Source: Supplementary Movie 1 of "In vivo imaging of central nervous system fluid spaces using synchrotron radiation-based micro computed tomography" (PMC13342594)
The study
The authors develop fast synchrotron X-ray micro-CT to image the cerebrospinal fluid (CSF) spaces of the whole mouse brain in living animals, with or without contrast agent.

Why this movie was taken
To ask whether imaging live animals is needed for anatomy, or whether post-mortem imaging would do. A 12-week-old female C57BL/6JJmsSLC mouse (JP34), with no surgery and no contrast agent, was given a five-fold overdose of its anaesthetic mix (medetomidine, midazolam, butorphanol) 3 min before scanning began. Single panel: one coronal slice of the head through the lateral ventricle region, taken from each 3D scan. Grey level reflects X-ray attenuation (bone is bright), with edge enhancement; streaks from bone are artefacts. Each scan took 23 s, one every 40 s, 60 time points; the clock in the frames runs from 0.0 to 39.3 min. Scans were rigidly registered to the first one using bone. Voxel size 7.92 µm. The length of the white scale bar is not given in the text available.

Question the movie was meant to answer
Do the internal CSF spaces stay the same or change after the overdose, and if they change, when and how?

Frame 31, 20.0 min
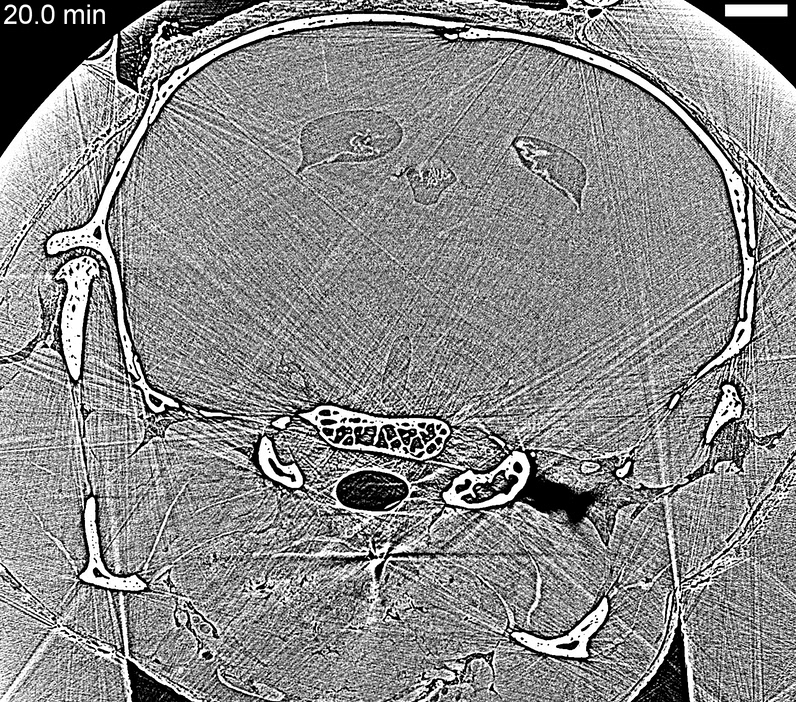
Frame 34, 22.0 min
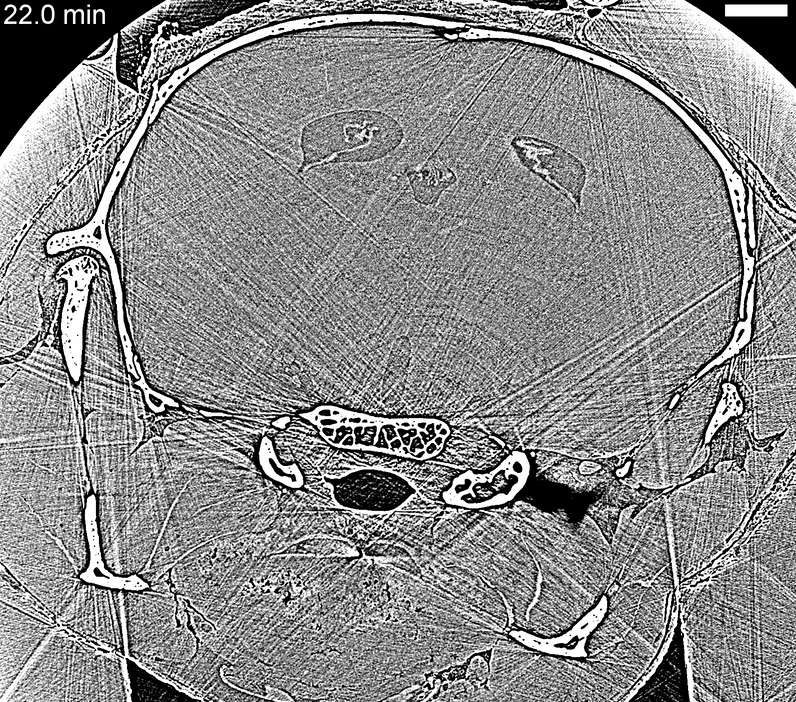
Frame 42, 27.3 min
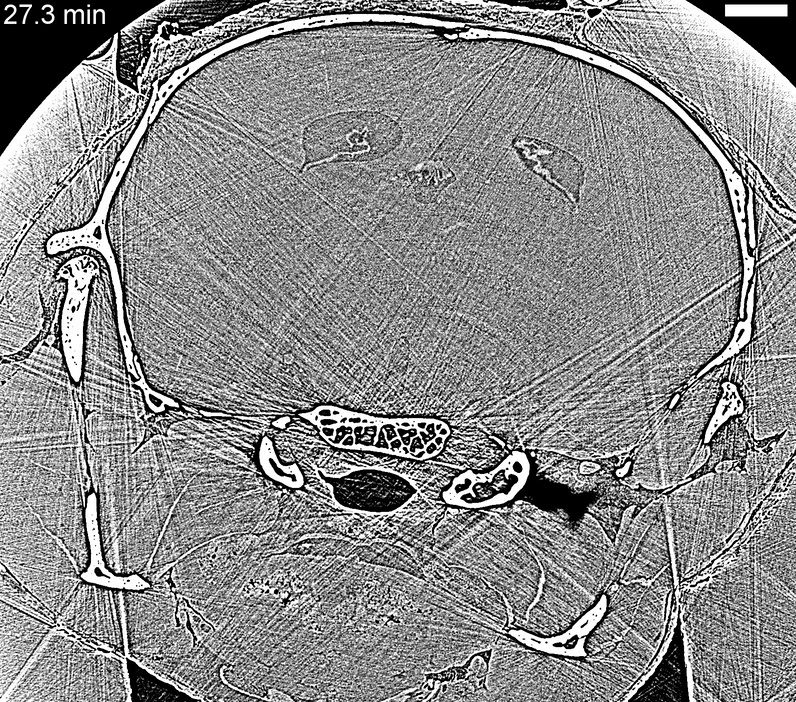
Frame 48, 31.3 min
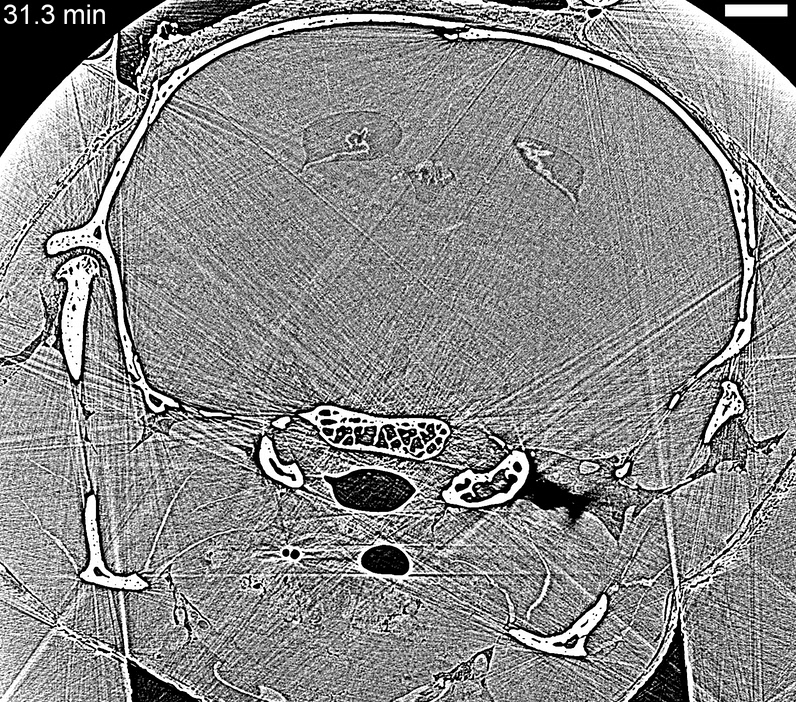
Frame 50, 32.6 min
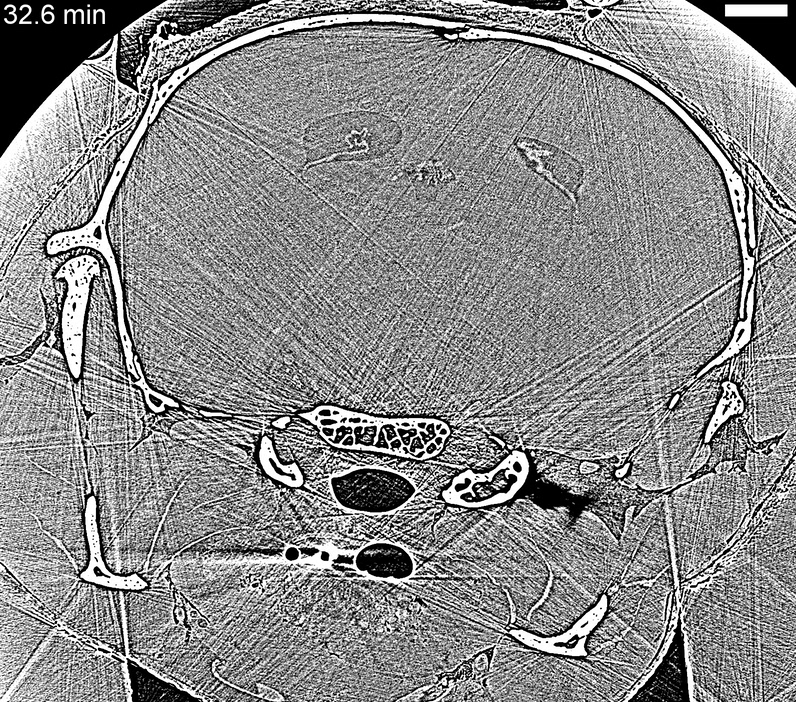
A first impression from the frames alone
Narrow chambers lose a much larger fraction of CSF area than the wide one. Seen: by the end the narrower lateral ventricle and the third ventricle lose about a quarter of their area, the wider ventricle only about a tenth. The pointed lower end of the narrower ventricle closes to a thin line. Inference: if every wall advances a similar distance, chambers with more wall per area lose a larger fraction, so no regional difference in swelling is needed. Alternatives are stronger swelling in tissue beside the narrow chambers, such as hippocampus and thalamus, or the tilted slice cutting the two sides at different levels.

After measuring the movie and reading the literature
Narrow brain ventricle shrinks proportionally more after death
In one brain slice of one mouse, the narrower of the two side ventricles lost nearly twice the fraction of its area that the wider one lost in the 20 minutes after death, and its shape explains only part, probably a little under half, of that difference.

First, the limits. This is one mouse, one slice and one left-right pair. No other opened movie shows a death, and the decisive test, three-dimensional wall displacement at matched anatomical levels, cannot be run. The reader's pure geometric account failed in this slice.

The observation stands for the lateral ventricles. Between frames 31-37 and 53-59 the wide one lost 9.0% (8.5-9.5) of its outline and the narrow one 16.5% (14.8-17.8). The third ventricle lost about 15%, anywhere from 12 to 26%, because its late edge is faint and plexus hides its roof. It lost more than the wide ventricle, but not demonstrably more than the narrow one. "A quarter" is too high: plexus-free areas fell 8% wide, 17% narrow and about 12% in the third ventricle. Cranial bone stays in place after death, so skull registration is not the cause.

Does shape explain it? If every wall advanced equally, perimeter over area predicts a narrow-to-wide ratio of 1.31; the observed ratio is 1.82 (1.59-2.04). Shape is thus a little under half of the contrast, and less from the frames 14-21 baseline (7.0 and 18.0%). Mean advance is about 1.4 times greater on the narrow side. The third ventricle, with most perimeter per area, should lose most under equal advance and did not clearly do so. The lateral ventricles' absolute losses match from frames 31-37 but not from frames 14-21.

Wall by wall, lateral walls advanced about 3 pixels on both sides, roofs 1.2-1.6, and third-ventricle free walls about 3-4. Lateral walls and roofs thus match left to right; the difference lies mainly in the narrow chamber's lower medial wall.

The cause of the excess is untested. The two sides are cut at different profiles. Before death both lateral ventricles drifted outward by 1-2 pixels and reset at the terminal breaths, so brain may move through a skull-fixed plane. Regional swelling is possible; tissue water was not measured.

The source paper already reports unequal loss in another mouse: 24% in the infused lateral ventricle, 38% in the other, and a printed 45% in the third ventricle. Those lateral ventricles began equal in volume, which speaks against width alone, though infusion confounds it. Human third-ventricle narrowing after death (PMC4664263) and collapse in fixed mouse brains (PMC6354066) are known. A live infused mouse also lost about 14% of its section, so such change is not specific to death.

Verdict: a real difference of a known kind. Shape contributes but is not sufficient here; what remains new is the measurement by side and wall in one uninfused animal.

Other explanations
1) Slice effect: unequal anatomical level of the two sides, or brain moving through a skull-fixed plane, supplies much of the excess over geometry: 50%, and may overlap with the mixture above. For: the two profiles differ strongly; before death both lateral ventricles drift outward by 1-2 px and then reset; plexus appearance changes between frames 21 and 31. Against as whole cause: stable cranial bone and steady loss in both lateral ventricles. Stable bone does not exclude brain moving inside the skull.
2) Real regional difference in swelling or stiffness: 25%. For: larger advance of narrow medial and 3V free walls. Against: lateral walls and roofs match left to right; tissue never measured.
3) Pure equal advance: 10% in 3D; it fails in this slice.
4) Contour error explaining the lateral-ventricle difference: under 10% (separate intervals, visible in overlay). It is a serious limit for 3V size: windows give 978 to 1094 px late, and part of its contour appears to move outward, consistent with mis-tracking at the roof.

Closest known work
Nearest: PMC13342594 (source, opened in passages): same phenomenon in another mouse in 3D, including unequal loss. Left as new: left-right areas over time and wall advance against shape in one slice of uninfused JP34.
PMC4664263 (opened in passages): human CT, third ventricle and sulci narrower after death, read as swelling; no lateral-ventricle comparison or minute-scale course in passages read.
PMC6354066 (opened in passages): ventricle collapse and non-uniform volume change in perfusion-fixed mouse brains.
PMC5374887 (opened in passages): ventricle collapse attributed to formalin fixation.
PMC6338719 (opened in passages): CSF tracer spreads to perivascular spaces after overdose; no ventricle size in passages read.
PMC4056281 and PMC12175363 (opened in passages): no such comparison seen. Du et al. 2022 appeared only as a citation and was not read.

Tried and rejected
My own earlier wording, that shape accounts for most of the left-right difference: withdrawn, as the 1.31 prediction against 1.82 makes it a little under half. Equal absolute loss as a key result: withdrawn, true only from the frames 31-37 baseline.
First contour run jumped to the plexus and gave narrow-side loss of only 6% from frames 1-8; fixed by limiting inward travel of the lower wall. The limit (3.5-4.5 px) could cap movement; the median was 2.6 px.
Falling skull image correlation suggested plane drift; bone overlays speak against skull drift, not against brain movement inside the skull.
3V roof could not be tracked. Movie 6 first-pass areas were affected by plexus gaps; hull and closed areas used instead.
Side result: narrow-side and 3V outlines already fall from frame 31 (20 min), before the paper's 29 min; one slice only.

